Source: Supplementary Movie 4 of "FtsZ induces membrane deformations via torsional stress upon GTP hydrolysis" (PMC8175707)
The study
The authors add purified E. coli FtsZ to giant lipid vesicles in a cell-free system, pull soft lipid tubes from the vesicles with optical tweezers, and test what FtsZ and its GTP hydrolysis do to the membrane.

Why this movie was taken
It shows a tube pulled from a deflated vesicle made of E. coli lipid extract, with FtsZ-YFP-mts*[T108A] added to the outside together with GTP. This is a mutant with low GTPase activity, fused to YFP and a membrane targeting sequence; it is compared with the GTPase-active version filmed in the same way. Green is the FtsZ protein (YFP); red is the lipid (ATTO655-DOPE). The tube runs horizontally, held by a trapped bead and the vesicle; the ends are not labelled in the frames. Spinning disk confocal; the printed clock runs from 1 to 899 s. No scale bar is printed.

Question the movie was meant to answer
What happens, if anything, to the shape of the tube and to the protein signal along it over time when FtsZ has low GTPase activity?

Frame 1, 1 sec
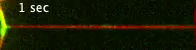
FtsZ, the tubulin-like protein that forms the bacterial division ring, binds GTP and joins head to tail into filaments. GTP hydrolysis weakens the contacts between subunits, so normal filaments keep losing and regaining them and can treadmill. Here a membrane targeting sequence replaces FtsZ's natural anchors and ties the filaments directly to the outer face of the lipid. The T108A mutant still polymerises but hydrolyses GTP slowly, so its filaments should turn over little.

The tube is a bilayer cylinder held open by the balance between membrane tension, which narrows it, and bending stiffness, which resists narrowing. Because the parent vesicle is deflated, its tension is low and the tube is soft enough for modest protein forces to deform it. The experiment asks whether FtsZ can do so without rapid hydrolysis.

At 1 s the tube is under axial pull and undeformed: its lipid signal runs straight and continuous, with no bends or coils. FtsZ is already dense on the membrane that tapers into one end of the tube, probably the vesicle, with a short extension into the neck. Along the tube its signal is weak and patchy, slightly stronger near the middle, so filaments probably have only begun to cover it.

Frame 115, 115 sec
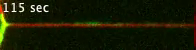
FtsZ-YFP-mts*[T108A] is sliding along the tube as small, mobile patches and is now gathering into one mid-tube cluster, without bending the lipid. The patch seen at 1 s can be followed: it moves toward the vesicle until about 23 s, outward by 45 s, inward by 61 to 65 s, and outward again by about 80 s, covering up to a sixth of the visible tube in one run. Such reversals look like short filaments or small bundles diffusing on a fluid bilayer rather than steady transport. From about 89 to 97 s another patch seems to slide in from farther out, and the mid-tube cluster becomes longer and brighter. Merging therefore probably adds to its growth, beside subunits binding from solution.

The tube remains essentially straight, so this sparse coat is not exerting a visible deforming force. At 115 s the mid-tube FtsZ lies slightly to one side of the lipid; this could be an asymmetric cluster, or tube motion between the two colour exposures.

On the probable vesicle, the border between FtsZ-dense and FtsZ-poor membrane moves toward the neck on one side, suggesting that the coat is a patch that slides or turns with the membrane.

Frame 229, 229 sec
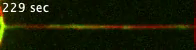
FtsZ-YFP-mts*[T108A] is holding together as a long-lived mid-tube cluster that travels as a unit toward the probable vesicle. Between about 120 and 190 s its centre moves by roughly a seventh of the visible tube while its length hardly changes, so whole filaments are sliding on the fluid membrane. Treadmilling is an unlikely motor, because this mutant formed static rings with almost no subunit turnover on flat membranes (PMC5979038). Lipid flow carrying everything along is also unlikely: a smaller cluster farther out moves the opposite way, from about 150 to 230 s. Other small patches slide inward and join the main cluster near 200 s, and it is longer by 229 s, so merging contributes to growth, though binding from solution may add too.

FtsZ also reaches farther from the neck onto the tube from about 195 to 229 s, either spreading from the dense vesicle coat or binding from solution. The coat border on the vesicle now only wavers, which weakens my earlier suggestion of steady sliding.

The tube shows no coils or lasting bends. The cluster's sideways offset comes and goes, so it is not evidence of deformation. Filament accumulation has not yet visibly overcome the tube's tension and stiffness.

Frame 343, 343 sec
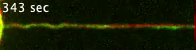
FtsZ is now bending the tube, and it does so where its coat is densest. A bend appears inside the travelling mid-tube cluster by about 250 s, followed by both lipid and protein and several times larger than ripples in the bare stretch. It does not hold its direction: it points to one side until about 265 s, to the other until 275 s, and back near 279 s. A short curved segment could do this if it turned around the tube axis, though sideways shape fluctuations would look similar.

The cluster meets the neck coat at about 270 to 275 s, and its drift then slows to a stop. From about 283 s the bend keeps one direction and from about 307 s it deepens, with further undulations toward the neck by 343 s. Joining an anchored coat probably stops the segment sliding and turning, so that its curvature is held. Other work proposes that FtsZ filaments are helical, curved in more than one direction (PMC5979038); the waves here could be a coil seen in projection.

The sparsely coated stretch stays nearly straight, which argues against general slackening. Since T108A hydrolyses GTP slowly, bending apparently does not need rapid turnover. Farther along, a bright FtsZ cluster lies beside nearly straight lipid, so local accumulation is not always sufficient.

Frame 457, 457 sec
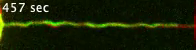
FtsZ is joining its separate patches into a nearly continuous coat, and bending spreads along the tube as they meet. The mid-tube and far clusters extend toward each other, and the lipid-rich gap between them narrows from about 381 s and closes near 450 s. Within about ten seconds of that, the far stretch changes from nearly straight to wavy, in both lipid and protein, although its own cluster had sat there for about 100 s without lasting bends. The link to neighbouring filaments therefore seems to matter as much as local coat: a joined coat can probably hold a twist or curvature that a free cluster would release by sliding or turning. A density threshold crossed at the same moment remains possible. The poorly coated end away from the vesicle stays straight, which strengthens the case against general slackening.

Nearer the neck, one bend keeps almost the same position from 361 to 457 s while its FtsZ signal strengthens, and it deepens by about a third until 440 s. A thermal ripple would be expected to wander, so the filaments have probably set into a stiff, curved scaffold, which slow GTP hydrolysis would help preserve. A coil is still unproven. The protein-lipid offset at 419 s probably reflects tube motion between exposures, not detachment.

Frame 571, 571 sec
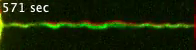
FtsZ-YFP-mts*[T108A] is completing its coat along the tube while the existing bends settle differently in different places. The coat's outer edge advances in small steps from 457 to 513 s into the last lipid-only stretch, reaching the far end of the visible tube by about 533 s. Filaments could be extending, sliding or binding there from solution. That stretch, straight when bare, shows only slight ripples by 571 s, again linking bending to coating.

The neck-side bend stays fixed, even when much of the tube swings sideways around 477 s. Shape surviving such motion favours a stiffened protein-lipid scaffold, and slow subunit loss probably helps preserve it. The mid-tube trough instead deepens by roughly 40 per cent and shifts slightly outward, and the bends beyond it slide away from the vesicle by up to about a quarter of their spacing. Filament forces are therefore probably near balance with tension and bending stiffness close to the neck, but still working farther out. The uneven spacing does not yet show a regular coil.

At 571 s lipid repeats the protein's waves with an offset opposite to that at 419 s, and the offset is gone or reversed within about four seconds, supporting motion between exposures over detachment.

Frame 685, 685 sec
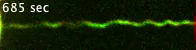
FtsZ-YFP-mts*[T108A] is deepening the bends across the middle and far parts of the tube. The mid-tube bend grows by about half between 571 and 685 s, and the far waves, still shallow at 571 s, roughly double in height, becoming clear from about 580 to 600 s. The FtsZ signal on the far stretch strengthens by about a quarter over the same interval. This stretch was coated well before its waves became clear, so coverage alone is not enough: filaments probably must become denser or join laterally before they overcome the tube's stiffness and tension. The very last part to be coated still shows only slight ripples. My earlier suggestion of force balance applies at most near the neck, where the oldest bend keeps its place and does not deepen.

The far waves are closer together and more regular than those at mid-tube, as a coil seen from the side would be, although a flat wave remains possible. The lipid already looks brighter on limbs that slope one way, which hints at a coil, while the protein does not yet show this clearly. Nearer the neck, lipid and FtsZ dim together from about 600 s, along with the vesicle edge. The tube is probably leaving the focal plane there, by tilting or coiling, rather than shedding its coat.

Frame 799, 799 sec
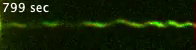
FtsZ-YFP-mts*[T108A] is holding most of the tube in what now looks like a coil rather than a flat wave, while turns at both ends of the visible tube still change. By 781 to 799 s, FtsZ and lipid both fade on alternating limbs: outside the neck region the brighter segments slope the same way, joined by faint or missing stretches, including a new gap between two of the tighter far waves. A thin optical section would produce this pattern from a helix, with one side of each turn in focus. A flat wave would not easily alternate this way, though a full three-dimensional view would be needed to prove it.

The last-coated end, only rippled until now, takes on a clear wave at about 750 to 760 s, more than 200 s after FtsZ reached it. Near the neck, the oldest bend flattens to about half its depth around 690 to 700 s although its coat stays visible. That turn has probably rotated or been redistributed along the coil, so the scaffold is stiff but not completely locked.

The neck-side signal recovers slightly near 700 to 720 s before dimming again in both channels, supporting focus change over coat loss. The mid and far bends largely keep their places, with wider spacing at mid-tube. Slow hydrolysis probably limits filament disassembly. Whether the far turns are tightening or just tilting is unclear.

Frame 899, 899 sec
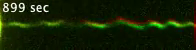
FtsZ-YFP-mts*[T108A] is mostly maintaining the deformed tube, with slow deepening only in the tighter far waves. From 799 to 899 s the mid-tube bends keep their places and height. The far waves grow by about a fifth and shift slightly outward, but their spacing stays the same, so the turns are not visibly tightening along the axis. Deeper waves at constant spacing could mean a wider coil, or a turn rotating into the plane of view. The gap between them partly fills by 849 s and fades again, which fits a limb moving through the focal plane.

Most bright limbs still slope the same way, supporting a coil, but a neck-side segment forms a shallow dip instead. The helix is therefore probably irregular there, perhaps because coat density or filament alignment varies. At 899 s lipid repeats the protein's bends with a sideways offset that was absent two seconds earlier, again suggesting motion between exposures.

The coat has probably come close to a mechanical balance with tension and bending stiffness, its filaments preserved by slow hydrolysis. Rapid GTP turnover is apparently not needed to make or hold this shape; whether it would drive further change requires the GTPase-active comparison.

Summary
FtsZ polymerises with GTP, and its membrane targeting sequence ties the filaments to the outside of a soft lipid tube. The tube's shape reflects a contest between filament forces and the membrane's tension and bending stiffness. At 1 s the tube was straight, with FtsZ dense on the probable vesicle but sparse on the tube. Small patches slid back and forth and by 115 s had gathered into a mid-tube cluster, which then travelled toward the vesicle as a unit. From about 250 s that cluster carried a bend that kept changing side; after it met the neck coat at about 270 to 275 s, the bend became fixed and deepened from about 307 s. The far stretch turned wavy within seconds of the coats joining near 450 s. The coat reached the far end of the visible tube by about 533 s. Mid and far bends deepened strongly from about 571 to 685 s, and the last-coated end became clearly wavy only at about 750 to 760 s, while the oldest neck-side bend flattened near 700 s. By 781 to 799 s alternating bright and faint limbs resembled a coil crossing a thin focal plane. Most bends then held their places to 899 s. Curved, twisted filaments probably imposed this shape, and slow hydrolysis probably preserved it.

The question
The tube changes from straight to persistently wavy, probably an irregular helix, as low-GTPase FtsZ goes from sparse patches to a nearly continuous coat. The movie answers clearly that deformation accompanies FtsZ accumulation: compare 1 and 229 s (straight) with 457, 685 and 899 s (bent, with lipid following protein). It answers only partly on three-dimensional shape; the sloping, alternately faded limbs at 685 to 899 s favour a coil without proving it. Rapid GTP turnover appears unnecessary for making or holding the bends, in line with the almost absent subunit turnover of this mutant on flat membranes (PMC5979038). From 799 to 899 s the far turns deepen slightly but do not draw closer together. In a companion movie (Supplementary Movie 3), which shows a similar tube and is probably the GTPase-active version, coated stretches keep moving and gather into tight, spring-like turns while bare tube stays straight; its file does not name the protein, so I hold the comparison loosely. No FtsZ-free control is shown here.

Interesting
First, coating comes well before bending: FtsZ covers the far end by about 533 s, yet a clear wave appears there only at about 750 to 760 s. Bending may need a threshold density or lateral filament contacts. I am fairly sure of the delay, less of its cause. Calibrated FtsZ intensity against local curvature, at several protein concentrations, would test it.

Second, the bends are about twice as close together in the far part as at mid-tube, while spacing near the neck is irregular. Coat density, filament alignment or attachment at the ends might set the local pitch. The difference is visible, but tilt could contribute. Fast three-dimensional imaging of several tubes, with varied tension, would separate these explanations.

Third, lasting bends twice appear when coats join: near the neck after about 275 s and in the far stretch near 450 s. Before joining, the mid-tube cluster slides and its bend changes side, as if it could turn around the tube. Joining may block that rotation and so let twist build into a coil. Two coincidences in one tube are weak evidence, since density also rises. Cutting or bleaching the coat to mark its rotation, or severing a link with a laser, would test it.

